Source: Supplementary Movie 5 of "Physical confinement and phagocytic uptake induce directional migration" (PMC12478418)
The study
The authors film mouse microglia-like BV-2 cells on fibronectin-coated glass, either free in liquid medium or confined under a layer of 1% agarose, and test how confinement, the cytoskeleton and adhesion bear on the uptake of IgG-coated beads and on cell movement.

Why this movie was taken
It tests the role of integrin adhesion, using cilengitide (60 µM), an inhibitor of αv-containing integrins, with water as the vehicle control. Four labelled panels: top left, water in medium; top right, water confined; bottom left, cilengitide in medium; bottom right, cilengitide confined. Grey is transmitted light (relief contrast), showing cells and 2 µm beads. Red is pHrodo on the bead-bound IgG, which fluoresces in acidic compartments such as the phagolysosome and so reports internalised beads. Beads were added shortly before imaging, and bead density can differ between fields. 20x objective, one image every 10 min for 8 h. Scale bar 50 µm.

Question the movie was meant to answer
Does blocking αv integrins change bead uptake or the way cells move, in medium and under confinement?

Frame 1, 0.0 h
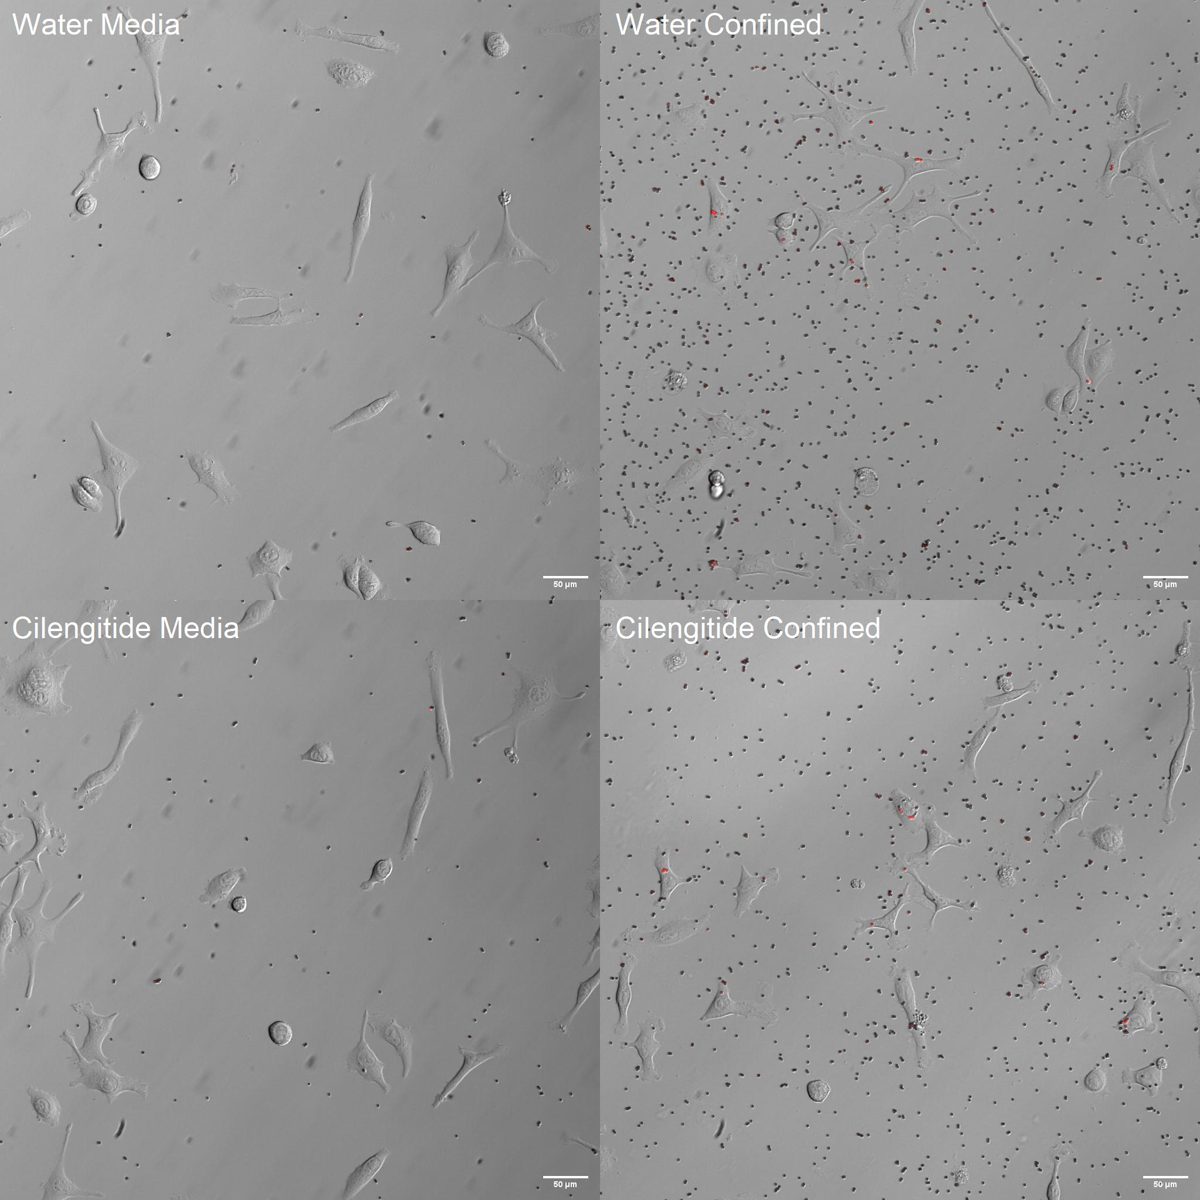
BV-2 cells are microglia-like phagocytes. Their Fcγ receptors bind the IgG on a bead and signal to actin, which drives membrane around the particle; the resulting phagosome then matures and acidifies, and pHrodo brightens. To reach beads the cells must also crawl, using actin protrusion, contractility and, to varying degrees, integrin grip on fibronectin. Cilengitide mimics the RGD motif and blocks αv integrins, so the experiment asks whether engulfment or movement needs that grip, and whether an agarose roof, which presses cells against the glass, makes it dispensable.

At the start, cells in all four conditions include spread, polarised forms, spindles or branched shapes with long processes, alongside a few rounded ones. Cilengitide-treated cells are still attached and spread, so αv block has not stripped them off; other receptors, or incomplete block, probably hold them.

Uptake has apparently begun under agarose: several confined cells, with or without drug, contain bright pHrodo spots. Cells in medium show almost none, but they have met few beads, many of which are blurred and probably still sinking. Confined cells sit among far more settled beads, so this early difference may reflect encounter rate. Some free beads also glow faintly, so only bright signal inside a cell is convincing evidence of uptake.

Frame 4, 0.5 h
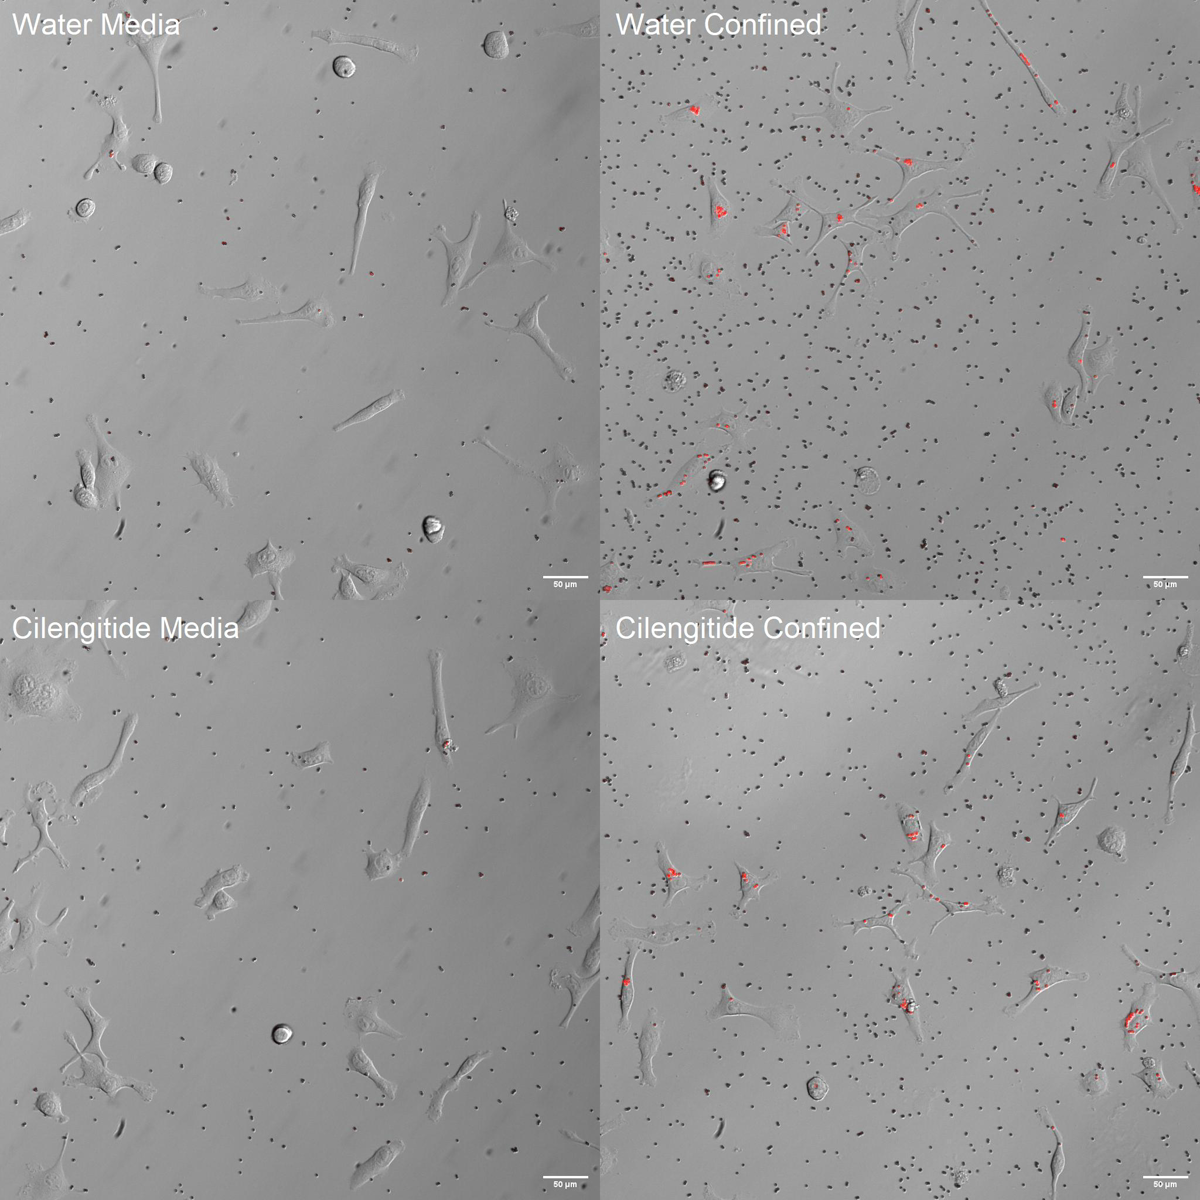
Phagosomes are filling and acidifying quickly under agarose, and αv block has not prevented it. In half an hour, bright pHrodo spots have spread from a few confined cells to many, in both water and cilengitide. Several confined cells hold clusters, one cilengitide-treated cell an arc of beads around its centre, probably because motors carry maturing phagosomes inward along microtubules.

In medium, more beads have settled, yet uptake remains rare. One cilengitide-treated spindle cell hints at the sequence: within 10 minutes a granular clump, probably debris of a dead cell, lodges at one end with dark beads beside it, and pHrodo appears there by 0.3 h and is bright by 0.5 h. Beads may have arrived with the clump, so this is not a clean case of capture, but acidification appears possible without full αv function. The scarcity in medium still fits low encounter, though confinement could also promote engulfment.

Adhesion also persists: a rounded cilengitide-treated cell in medium flattens beside its neighbour. Among the water controls in medium, a round cell becomes two, probably completing division, so not all rounding means detachment.

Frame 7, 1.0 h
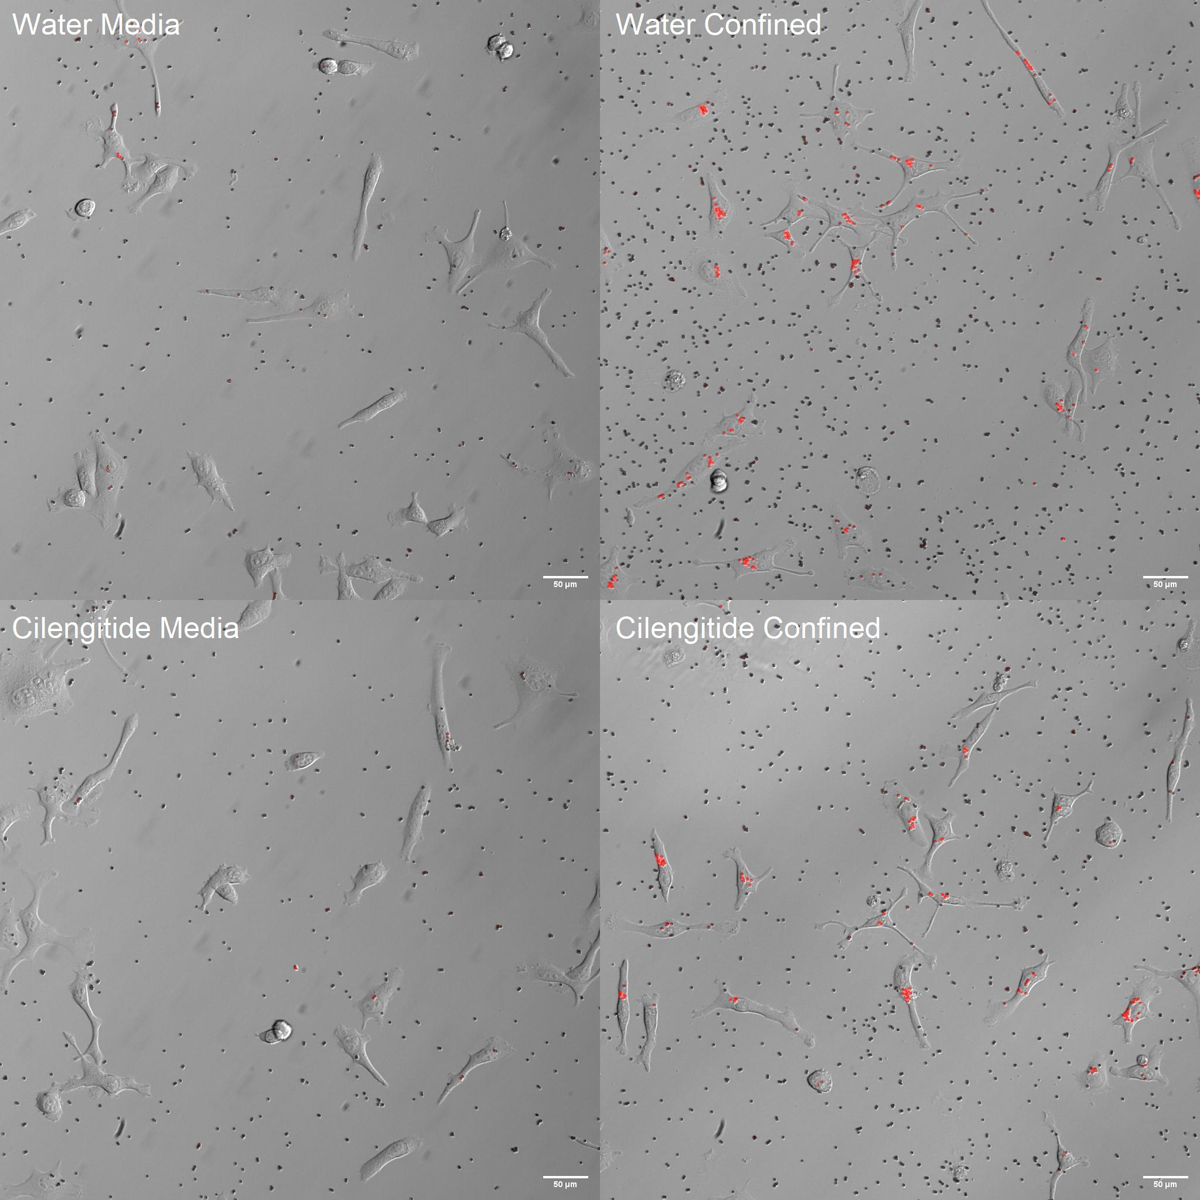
Uptake is now spreading among cells in medium, consistent with more beads having reached the glass. With cilengitide, pHrodo spots appear in several spread cells that lacked them, and the spindle cell that filled first still carries its cargo. Water controls in medium also gain a few. Uptake without full αv function is therefore no longer a single-cell case, though unequal bead numbers prevent comparing rates.

Confined cells still lead with or without drug, and many add to their clusters. The cilengitide-treated cell with the arc of beads now holds a tighter cluster, supporting inward transport of phagosomes.

Division and re-adhesion proceed in the water controls in medium: one round cell splits within 10 minutes, and by 1.0 h both daughters have spread with processes, probably by rebuilding substrate adhesions. In drug, a round cell becomes a doublet, probably also dividing; whether its daughters spread will be informative. Cilengitide-treated cells still reshape, and one in medium draws away from its spindle-shaped neighbour, so αv block has not abolished movement.

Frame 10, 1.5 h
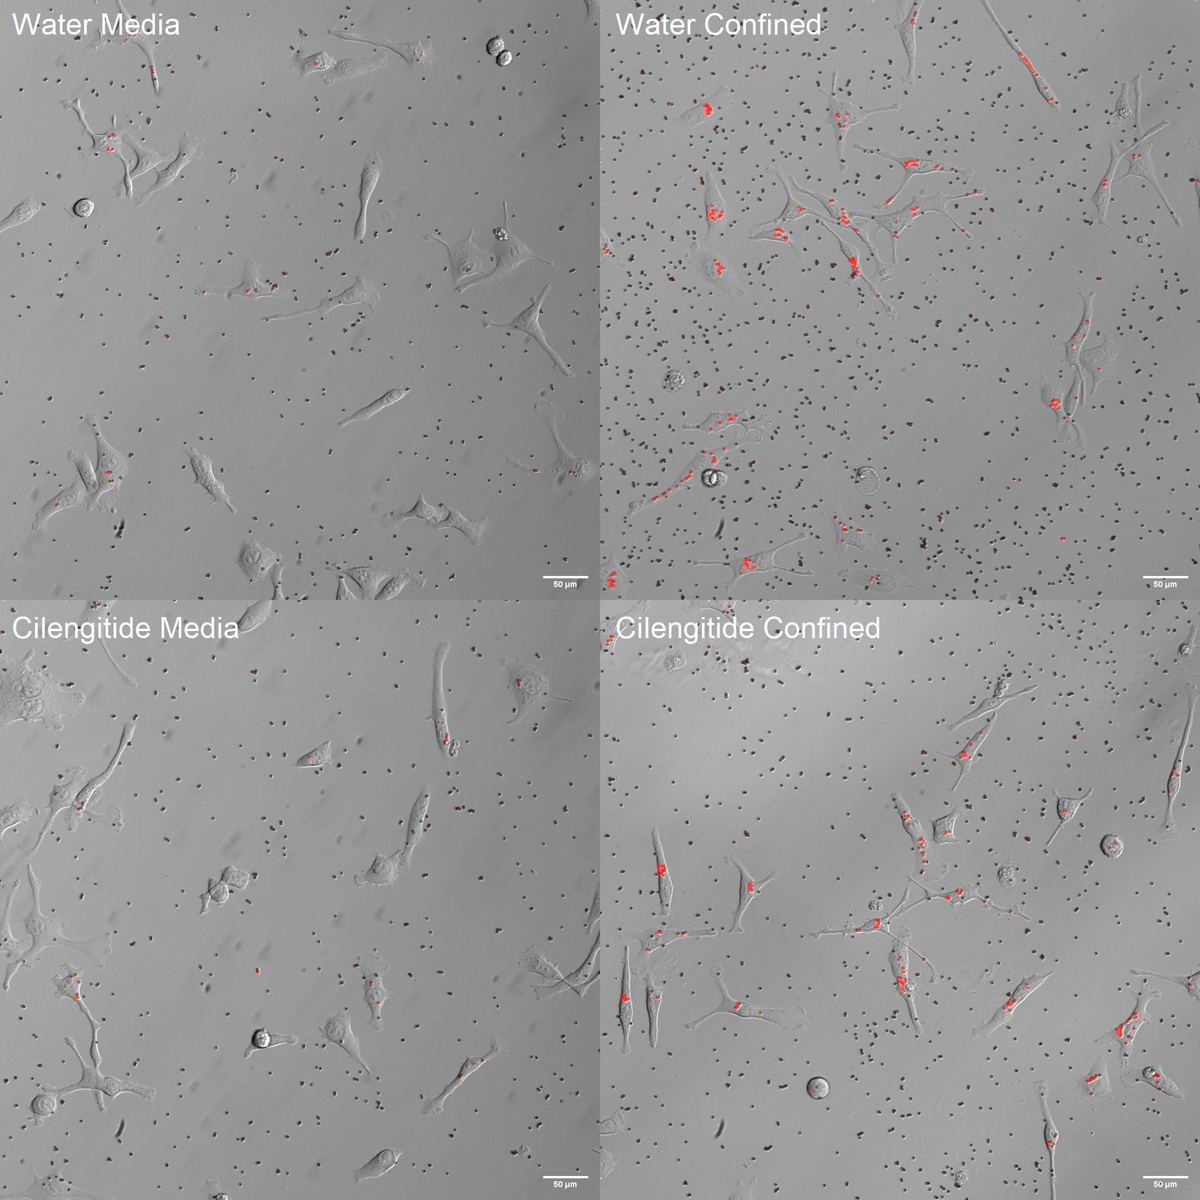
Cells under αv block can engulf and acidify beads within about 10-20 minutes of contact. One elongated cilengitide-treated cell in medium, trailing a long tail, has dark beads gathered beside its broad, nucleus-bearing front at 1.0 h. By 1.2 h beads in that front glow with pHrodo, and by 1.5 h the signal has broken up into separate spots around the cell body. Capture here probably occurs at the leading edge close to the nucleus, and Fcγ signalling to actin appears sufficient for it without full αv grip.

In medium, water controls also gain spots in a few more cells, and confined cells keep their lead with or without drug, compacting and adding to existing clusters.

Adhesion remains dynamic. Rounded water-control cells in medium flatten and elongate. In drug, one member of the doublet spreads while the other stays round, so division remains unproven. Another treated cell crawls into contact with a spindle-shaped neighbour, so migration continues. Under agarose, two treated cells that were already rounded, each with a few pHrodo spots, become smooth spheres, perhaps entering mitosis.

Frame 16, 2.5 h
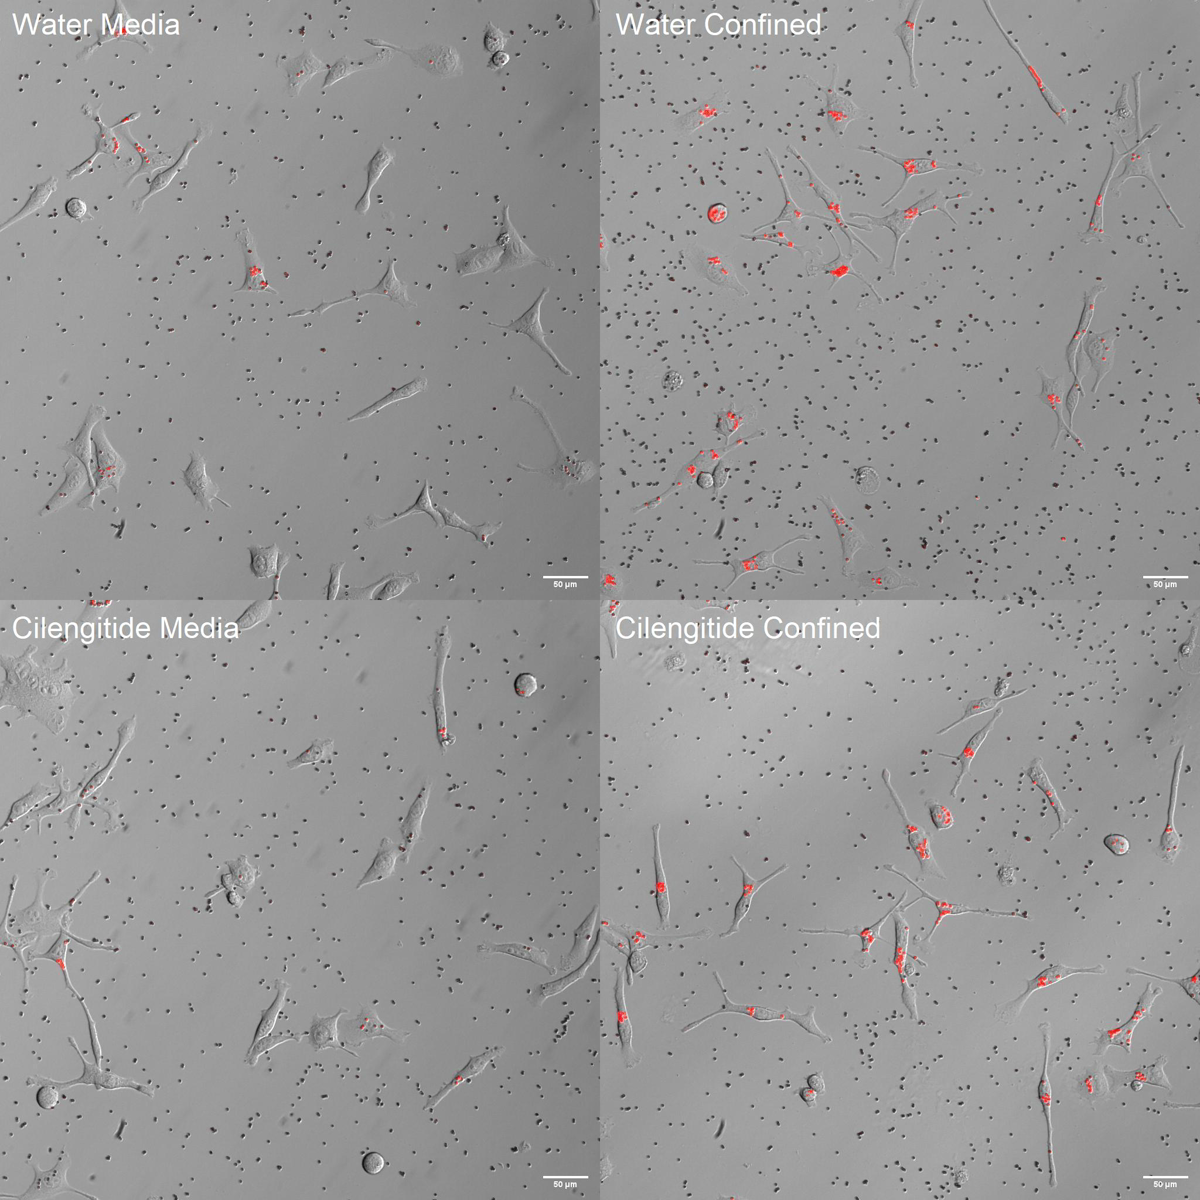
BV-2 cells keep dividing, spreading and crawling while carrying phagosomes, and αv block prevents none of this. Under agarose with cilengitide, a round pHrodo-bearing cell becomes a doublet by about 2.2 h, probably through cytokinesis, so neither cargo nor roof seems to prevent division. Other bead-laden cells round up here and in the confined water control, perhaps also for mitosis; the same happens to a pHrodo-positive treated cell in medium.

Re-adhesion also survives the drug: in medium, the still-round member of the earlier doublet flattens by about 1.8 h, and the pair takes on elongated shapes. The grip need not come from α5β1, which cilengitide also binds at nanomolar affinity [PMC3267166]; receptors that use other sites on fibronectin, such as α4β1 or syndecans [PMC5144869], β2 integrins, or incomplete block are possible. A nearby treated cell narrows into a spindle, then re-spreads against its neighbour. Under agarose, a bead-laden treated cell contacts a small granular body at about 2.0 h and holds it against its surface.

Uptake in medium rises, but confined cells add more: the pHrodo-positive area grows by about half in drug and a quarter in water, from a much larger start, as clusters also compact. One water-control cell in medium gathers several spots into a compact cluster.

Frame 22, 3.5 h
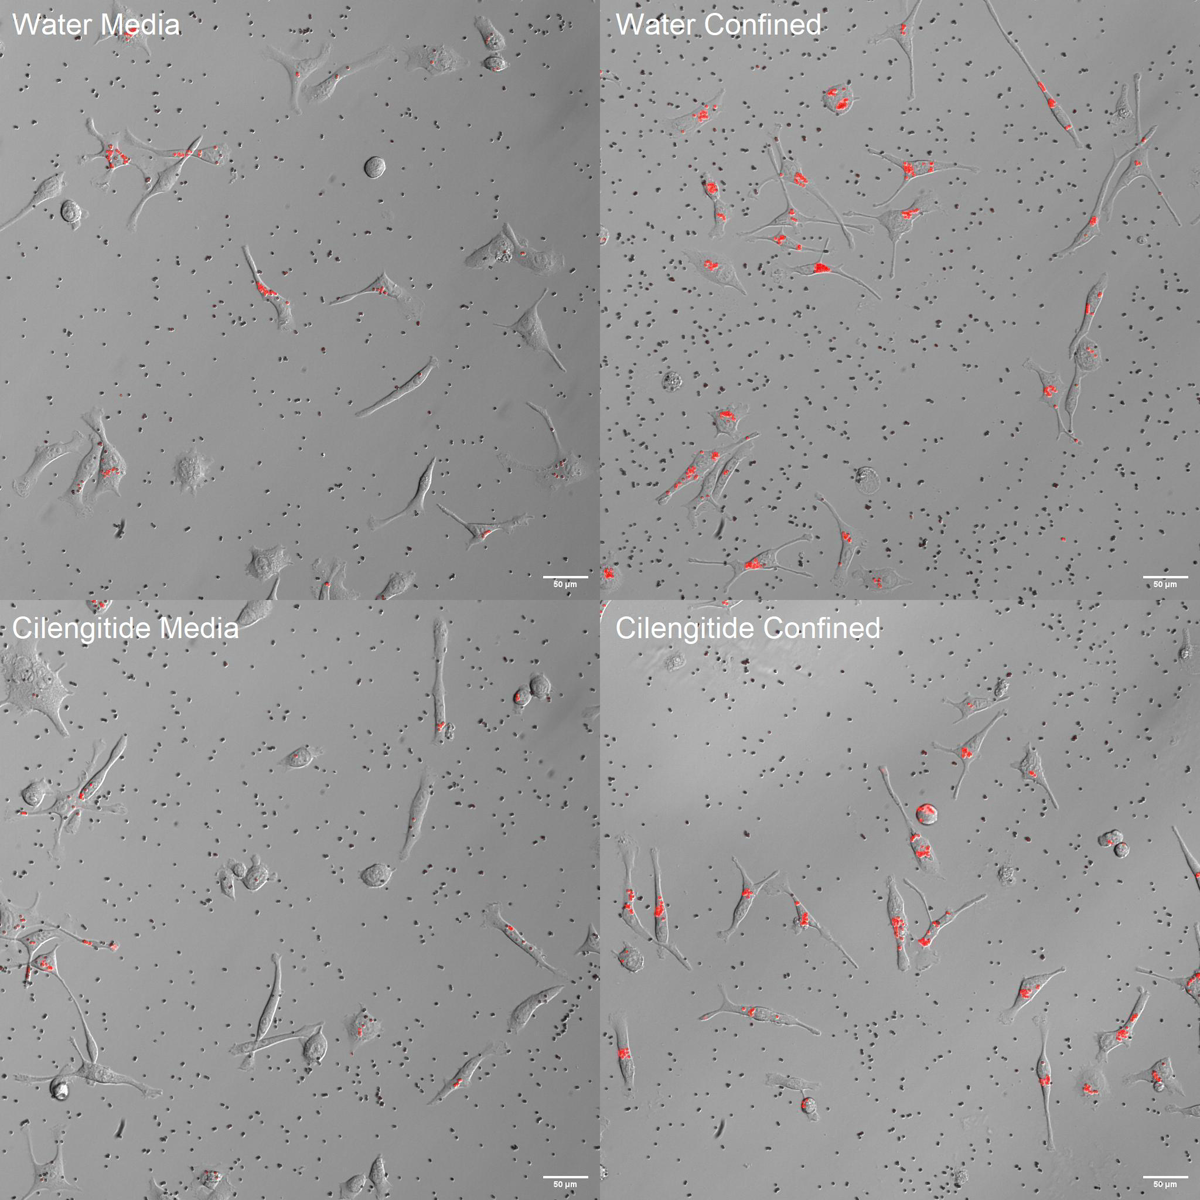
Division and uptake now run side by side in all four conditions, with no visible arrest from αv block. The pHrodo-positive treated cell that had rounded in medium becomes a doublet by about 3.0 h, with signal mainly in one member. Under agarose, a treated round cell also becomes a doublet, and the bead-laden round water control resolves into two bodies that both carry pHrodo. Phagosomes are therefore probably shared between daughters, sometimes unevenly. Re-spreading continues under drug as one member of an earlier confined doublet flattens. A water control in medium rounds within 10 minutes, probably entering mitosis.

Uptake in medium keeps climbing, with the pHrodo-positive area roughly doubling in both water and drug. In a branched treated cluster, a process extends and gains pHrodo spots along its length and at its tip, which suggests that protrusions can capture beads as well as the cell body.

Migration persists as well: one confined treated cell moves steadily by about 75 µm in the hour, drawing out a tail, keeping its phagosome cluster with the cell body and carrying along the granular body it picked up at about 2.0 h. It probably uses residual adhesion, receptors the drug spares, or traction from the roof.

